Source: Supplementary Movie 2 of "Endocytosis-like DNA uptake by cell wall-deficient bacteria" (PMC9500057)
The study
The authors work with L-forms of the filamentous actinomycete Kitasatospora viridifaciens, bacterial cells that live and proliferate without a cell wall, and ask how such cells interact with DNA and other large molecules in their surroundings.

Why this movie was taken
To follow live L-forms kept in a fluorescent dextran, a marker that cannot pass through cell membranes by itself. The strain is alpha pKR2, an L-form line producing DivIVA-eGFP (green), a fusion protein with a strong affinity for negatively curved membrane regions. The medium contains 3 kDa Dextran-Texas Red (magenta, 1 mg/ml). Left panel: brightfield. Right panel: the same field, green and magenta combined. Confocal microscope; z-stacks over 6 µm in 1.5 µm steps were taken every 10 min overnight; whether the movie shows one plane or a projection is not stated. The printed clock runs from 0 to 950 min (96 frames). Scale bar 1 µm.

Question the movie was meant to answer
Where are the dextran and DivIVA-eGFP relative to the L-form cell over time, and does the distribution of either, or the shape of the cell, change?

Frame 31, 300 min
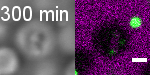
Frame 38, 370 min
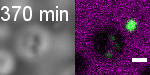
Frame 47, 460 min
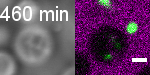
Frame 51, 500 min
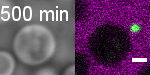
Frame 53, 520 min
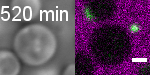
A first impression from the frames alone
An elongated medium-filled fold becomes a round compartment, with loss of its lower link to the medium. Frames: at 300-460 min dextran lies in a narrow strip over two dark brightfield bodies and meets the medium at the lower cell margin. At 550-570 min the two bodies become one oval, and by 630-640 min a round compartment has dextran-poor cytoplasm all around it in this plane. Note measurements put the lower gap at about 60% of the medium at 560-570 min, 40% at 590-600 min and 31% at 630-640 min; the first drop occurs at an unchanged apparent cell width of about 2.4 um. Inference: membrane infolding narrows its mouth or pinches off, giving endocytosis-like capture of medium in a bacterium without a wall. Because the membrane itself stays dextran-tight, DNA or other molecules that cannot cross it could enter this way. Focus drift and a hidden neck prevent proof of closure.

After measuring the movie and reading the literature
Wall-less bacterium folds medium into internal compartment
In the one wall-less bacterium filmed, a narrow fold full of outside medium becomes a round internal compartment and its lower link to the medium dims, which the paper already reports as vesicle formation, but the movie cannot show whether the compartment seals.

This rests on one cell in one movie. Whether the compartment seals cannot be tested here: that needs the z-stack, a membrane dye, or bleaching and wash-out of dextran.

An L-form has no wall to hold its membrane in place, so a fold of membrane can carry surrounding medium into the cell's outline. The first reader saw such a fold turn round and lose its lower link to the medium. Both parts are in the pixels. After registering and averaging, dextran forms a strip reaching the lower margin at 300-460 min, an oval at 560-570 min and a round body by 610-650 min. Cytoplasm on the left stays dark, which argues against leakage.

Focus is the main danger, because the strip appears as the plane leaves mid-cell and disappears when it returns. In frames with the same apparent cell radius the lower sector still falls, from 0.51 of the medium to 0.27 at radius 19 px and from 0.39 to 0.24 at radius 20 px. Bins hold one to eleven frames, and neighbouring frames are not independent.

The later history goes partly against isolation. After 730 min the lower sector brightens again, to 0.49 and 0.53. An added test shows this is mainly in the inner ring, as a growing compartment would give; a box at the lower DivIVA focus recovers only 0.07 of the 0.26 it lost. The lower-right and right rims, however, become brighter than in the strip period, and dextran in the compartment rises to about 0.85. A simulation with assumed blur shows that a sealed vesicle close to the surface and one with a neck along the optical axis look almost the same; one interval (770-820 min, 0.73) exceeds every sealed case tried. I put infolding at 0.85 and complete sealing by the end at about 0.5.

The paper reports this event in this cell: dextran inside after 290 min, inward bulging flanked by DivIVA at 560 min and a vesicle after 640 min, shown in Fig. 2e and drawn as engulfment and pinching in Fig. 5. In its fixed-time counts 29 of 489 L-forms took up dextran, fewer with azide and none detected at 4 °C. Medium-holding vesicles formed by invagination were already proposed for Listeria L-forms. None of the four other movies opened follows formation with dextran.

What remains is a caution: 640 min falls in the most enclosed-looking interval, not at a demonstrated closure. Interest is low because event and explanation are published.

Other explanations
1. Open pit or cup, mouth along z or moved to the lower right, never sealed (about 0.4; compatible with infolding). For: brighter lower-right/right rim and compartment dextran rising after 640 min; a z-neck changes the simulated path by no more than 0.01. Against: round sharp brightfield rim at 830-950 min.
2. Focus drift makes the whole sequence (about 0.07). For: the strip appears as apparent radius drops at 290-300 min and vanishes at r 21; 110 min at r 19 reads 0.28. Against: the lower fall holds at matched r 17-18, 19 and 20.
3. Two cells with medium between them, then rearranging (about 0.07). For: strip beside two dark bodies. Against: one circular brightfield outline at mid-plane.
4. Dextran leaking through the membrane (under 0.03). Against: left cytoplasm stays low, though it does rise slightly, from 0.14 to about 0.25 late.

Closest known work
Nearest: PMC9500057 (source, opened): same cell, event and interpretation. Left as new: only the focus-matched time course of the link and the late brightening, a caution and not a new phenomenon.
PMC5123018 (opened, passages): Listeria L-forms; its model has invaginations pinching off as vesicles holding extracellular fluid. Different species; fluid content suggested from phase contrast in the passages read.
PMC7264237 (opened, passages): protoplast/spheroplast vacuoles; membrane invagination when solution is released near an L. amnigena spheroplast. Artificially driven.
PMC12912728 (opened, passages): wall-less cells form vesicles 'by a process similar to endocytosis'. No dextran passage returned.
The source also cites dextran uptake in B. subtilis L-forms as fluid-phase endocytosis; not found in one search, not opened.

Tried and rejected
Fixed-threshold dark area as focus proxy merged with neighbouring cells. Ray minima depended on angle; widest path used instead, but it is not a seal test. Focus alone rejected by matched-radius comparison. My earlier reading that the lower link simply reopens was narrowed: the late rise is mainly in the inner ring, and the box at the lower focus recovers little.

